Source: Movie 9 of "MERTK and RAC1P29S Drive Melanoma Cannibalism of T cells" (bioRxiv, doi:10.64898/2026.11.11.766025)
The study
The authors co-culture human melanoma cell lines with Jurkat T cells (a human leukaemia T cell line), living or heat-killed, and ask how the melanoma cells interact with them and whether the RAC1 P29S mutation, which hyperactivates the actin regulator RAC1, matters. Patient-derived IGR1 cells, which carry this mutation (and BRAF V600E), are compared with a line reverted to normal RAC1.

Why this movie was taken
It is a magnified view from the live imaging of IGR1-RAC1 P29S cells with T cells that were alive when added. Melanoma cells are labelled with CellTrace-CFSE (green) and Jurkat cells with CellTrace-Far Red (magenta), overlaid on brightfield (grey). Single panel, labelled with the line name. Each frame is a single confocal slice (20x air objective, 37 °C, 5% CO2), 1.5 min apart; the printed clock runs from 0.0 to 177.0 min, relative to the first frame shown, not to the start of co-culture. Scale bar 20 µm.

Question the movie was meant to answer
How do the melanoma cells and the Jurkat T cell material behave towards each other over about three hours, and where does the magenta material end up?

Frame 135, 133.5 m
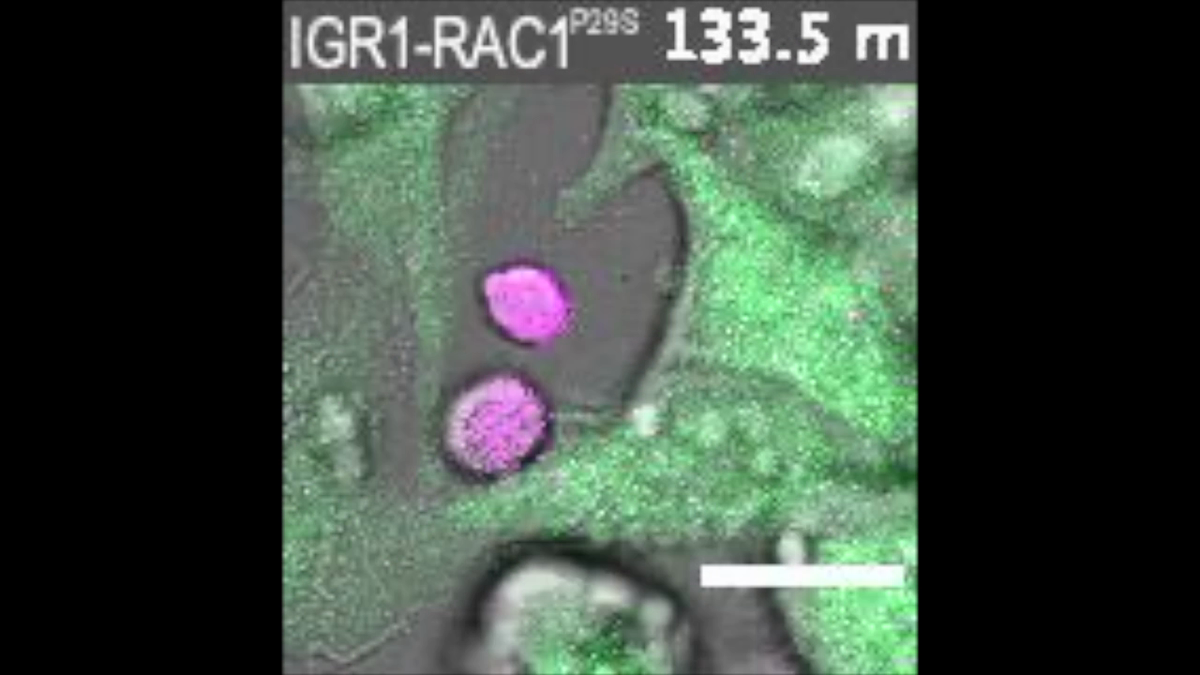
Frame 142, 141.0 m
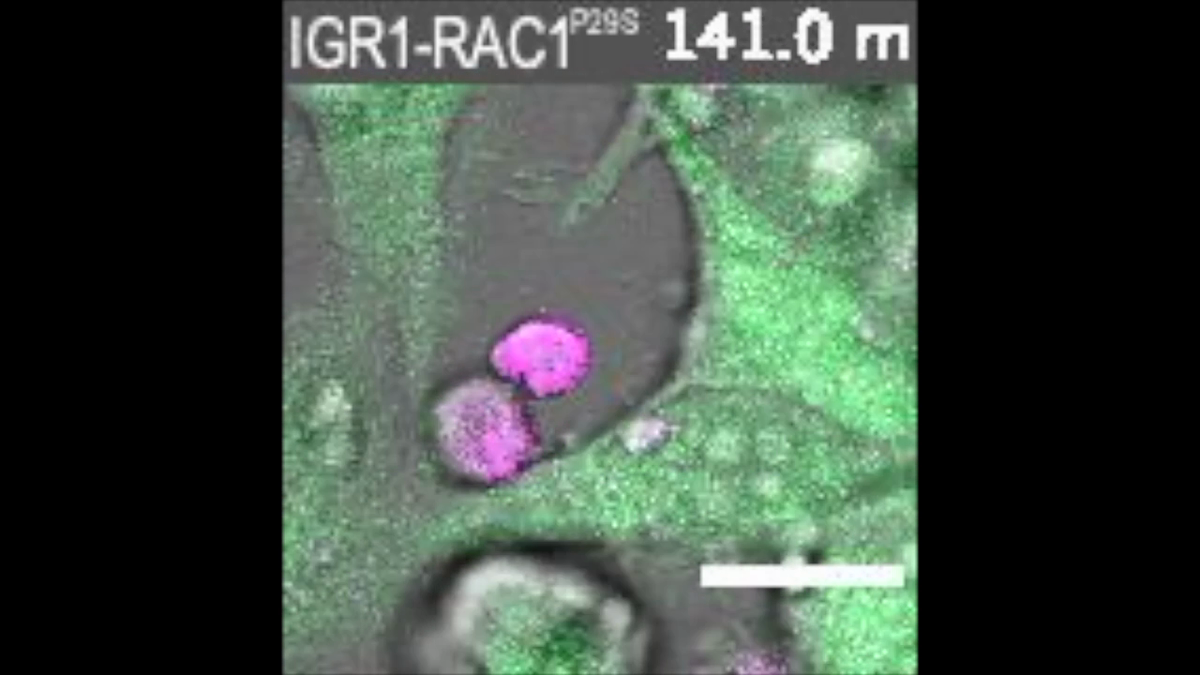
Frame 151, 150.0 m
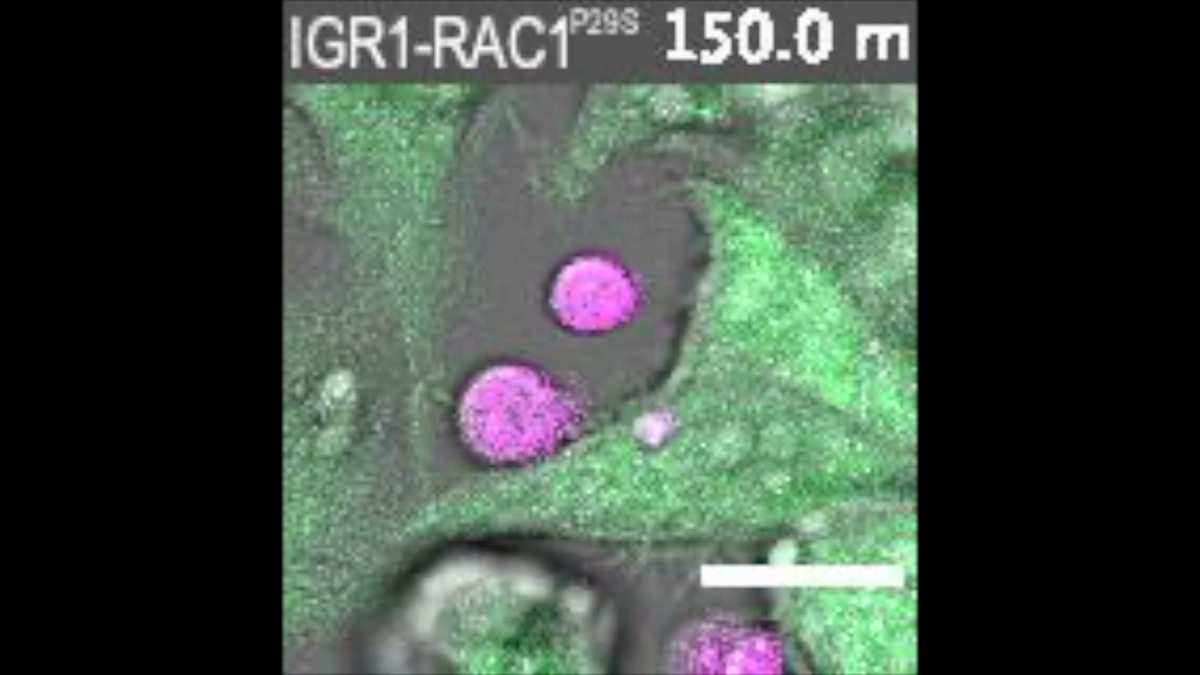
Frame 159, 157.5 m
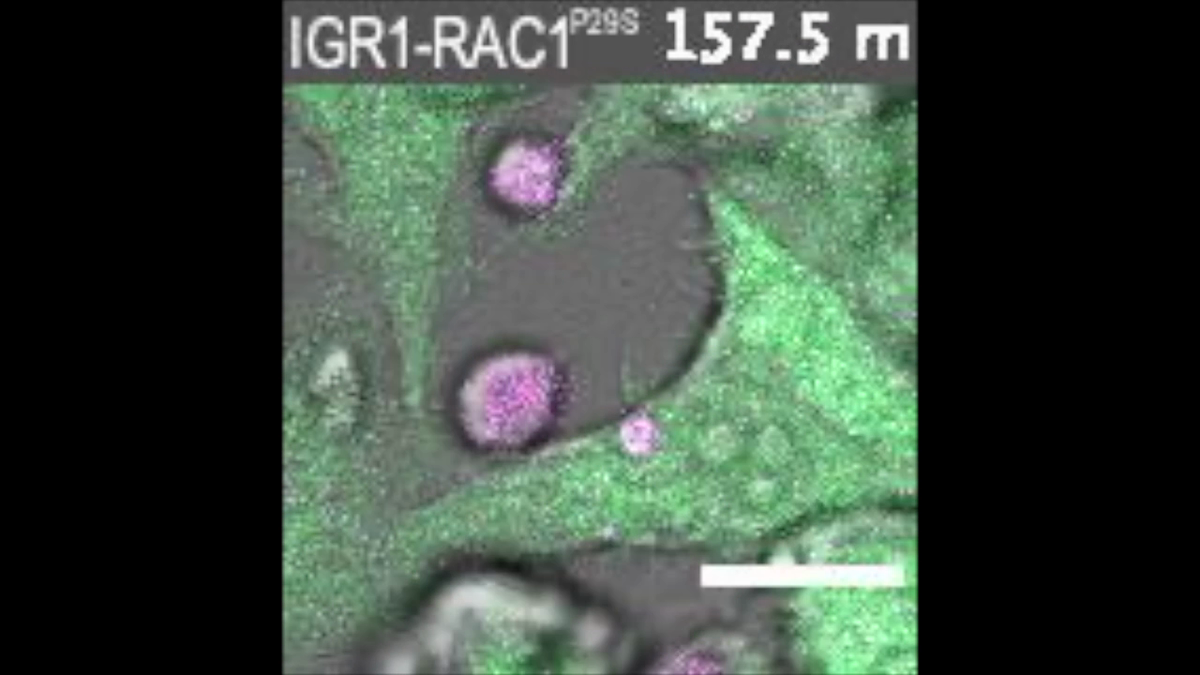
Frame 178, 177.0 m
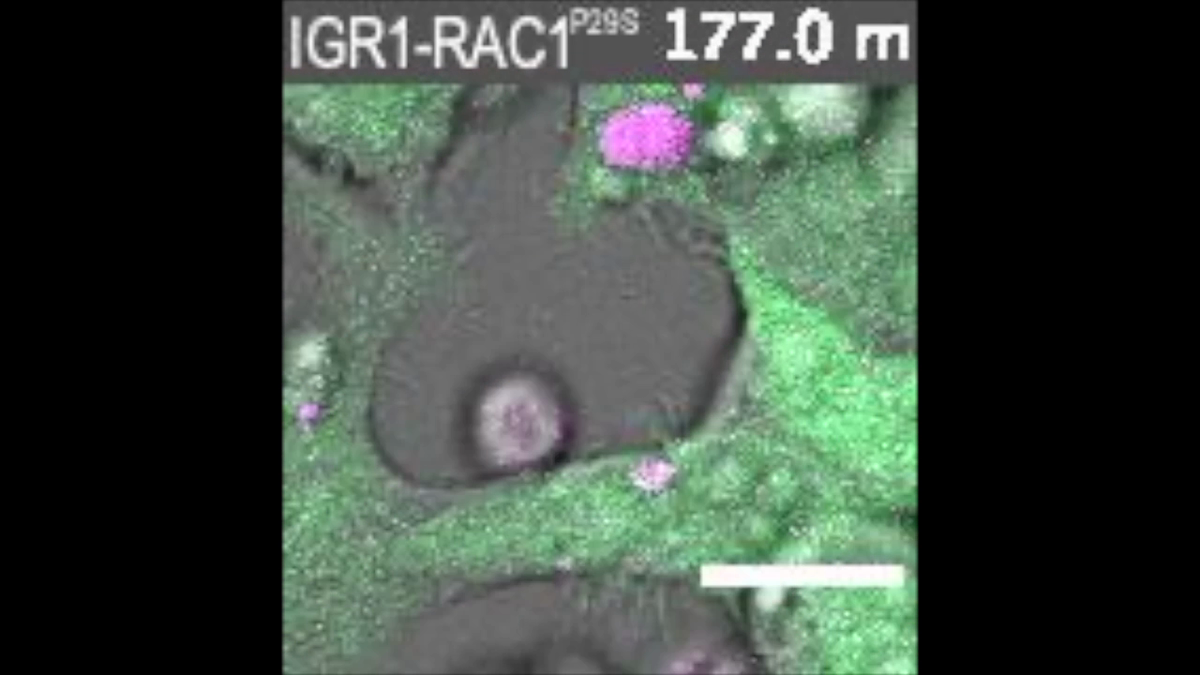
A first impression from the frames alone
A T cell body enters a melanoma cell as a dumbbell, possibly from the upper surface, and possibly by its own effort. Seen: the outer body contacts the ruffling process at 156 min. At 160.5-165 min it is a pale, slightly CFSE-tinted refractile spot with little Far Red. At 171 min a strongly Far Red front lies inside the cell outline with a blurred pale tail outside, and by 177 min it is a compact Far Red oval bordered by CFSE-labelled cytoplasm. Inference: loss of Far Red with gain of refractility suggests the body first sat above the confocal plane and then descended, so entry may have been through a dorsal cup and not only from the side. The tint fits a thin melanoma veil over it. A narrow neck can mean squeezing by a contractile cup rim, but it is also expected if a living T cell crawls into or beneath the melanoma cell (emperipolesis-like or entotic entry). RAC1-driven engulfment is favoured because ruffles and a collar precede entry, but the direction of force is not shown.

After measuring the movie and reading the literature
T cell body squeezes through a melanoma neck
In two uptake events, one in each of two movies, a T cell body touches a melanoma process, vanishes from the imaging plane, and reappears within the melanoma outline as a narrow-necked shape that rounds up within minutes; which cell supplies the force, and whether the membrane closes, was not tested.

Tests that would settle the mechanism cannot be run on these files: there is no z-stack, no membrane or actin reporter and no live inhibitor movie. What follows is an order of events, seen in full in 2 of 7 uptakes looked at.

In Movie 9 a small T cell body holds a Far Red profile of 61-67 um2 until 154.5 min. It meets a ruffling melanoma process, falls to 19 um2 by 159 min and is undetectable from 160.5 to 169.5 min. Brightfield shows a refractile spot, then at 168-169.5 min an elongated body at the melanoma edge, blurred at its outer end. At 171 min a Far Red inner lobe tapers into a pale tail, and by 172.5-177 min a compact oval of about 46 um2 lies within CFSE-labelled cytoplasm. The neck stage rests on three time points, since every third frame is a near-duplicate.

Several measurements limit the reading. The neighbouring free T cell began to dim before contact, and edge sharpness slipped slightly, so some focus drift is likely. Yet the inner lobe regained Far Red while that cell stayed dim. The same body went pale earlier without being taken up, and green tint appears only late, barely above its earlier maximum. Neither proves a melanoma veil.

Movie 8 gives the second case: a CFSE-labelled tube holds a T cell, Far Red vanishes after an uneven fall, a sharp lobe with a blurred tail appears, and Far Red returns inside. Two further Movie 8 uptakes show part of the order by eye. Movie 5, the early nibble in Movie 9 and Movie 10 do not show it. Revertant cells were only surveyed coarsely, so dependence on RAC1 P29S is untested.

The best explanation is melanoma-driven capture, then passage through a narrow cup mouth. Self-powered T cell entry is not excluded, but melanoma protrusions came first in both events. A myosin-powered rim is not supported by the authors' inhibitor screen on dead targets.

The paper prints Movie 9 only for the earlier nibble (Fig 2H), and Movie 8 without its intermediates (Fig 2G). Fig S3 and Movies 11-12, from the same co-culture, were not opened. The nearest paper I opened already shows hourglass targets and upright-pivoting cups in macrophages; another shows dumbbell targets. What is left as new is these shapes in two uptakes by RAC1-P29S melanoma cells: a new case of a known kind.

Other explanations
1. The body slides beneath or over the melanoma cell without closure: about 17%. For: one slice, and the movie ends 6 min after entry. Against: a surrounding CFSE rim at its position, though CFSE exclusion is partly built into the colour arithmetic.
2. The T cell powers its own entry (emperipolesis-like or entotic): about 10%. For: lobed and mobile before contact (153-154.5 min); T cell lines are reported inside tumour lines. Against: a 12.7 um jump in one interval suggests a loose body, it looked irregular and fragment-like early on, and melanoma ruffles or a tube come first in both events. No test of force is possible here.
3. The inner Far Red is a different body entering from the top edge: about 8%. For: a Far Red speck is at the top edge from 166.5 min and touches the oval at 172.5-174 min; Far Red tracking has an eight-time-point gap (160.5-169.5 min). Against: at 171 min it is continuous with the pale outer tail.
4. Focus drift makes the pale phase: about 5% as a complete account, likely a contributor. For: the free cell dims before contact and edge sharpness slips. Against: it does not explain the neck or the final position.
Partial entry cuts across all: the final slice is 73% of the original, and a pale blurred piece is at the edge at 174 min.

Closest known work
Nearest: PMC7948798 (opened). 3D live imaging of macrophages: red cells squeezed through a narrow orifice become hourglass-shaped and then round up (sinking, 10-25 min); elongated cups pivot upright before internalisation. Same: deformation, upright pivot (inferred here), timescale. Differs: opsonised red cells, professional phagocytes. Left as new: the same shapes in two uptakes of living Jurkat material by RAC1-P29S melanoma cells.
PMC8585483 (opened): macrophage cups constrict soft targets into dumbbells, sometimes followed by sudden completion. Differs: antibody-coated gel beads.
PMC3610684 (opened): T, B and NK lines found inside tumour lines including mouse B16 melanoma, interpreted as invasion. Differs: mainly fixed samples; no such entry sequence in the passages read.
PMC10453162 (not opened, abstract): phagocytosis by primary melanoma lines.
PMC13079925 (not opened, abstract): active Rac cannibalism by Drosophila border cells.

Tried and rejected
Template matching of Movie 9 into Movie 6, to follow the event beyond 177 min: best correlation 0.66 with inconsistent times, so no match was accepted; no positive control was run, so the fields could still overlap.
Pallor as evidence of engulfment: rejected, because the same body was pale at 58.5-61.5 and at several points 76.5-124 min and stayed free.
Green tint as proof of a melanoma veil: rejected; absent at 160.5-163.5 min and only modestly above the pre-capture maximum later.
Gross focus jump: not supported by melanoma brightness or texture, but the free cell and edge sharpness allow slight drift. Some automatic spot picks on the free cell (165-168 min, 175.5 min) fell elsewhere and were not used.
Calling the route common: dropped, 2 of 7.
A search for T cell entry time-lapse gave no paper with this sequence in melanoma, which is not proof of absence.

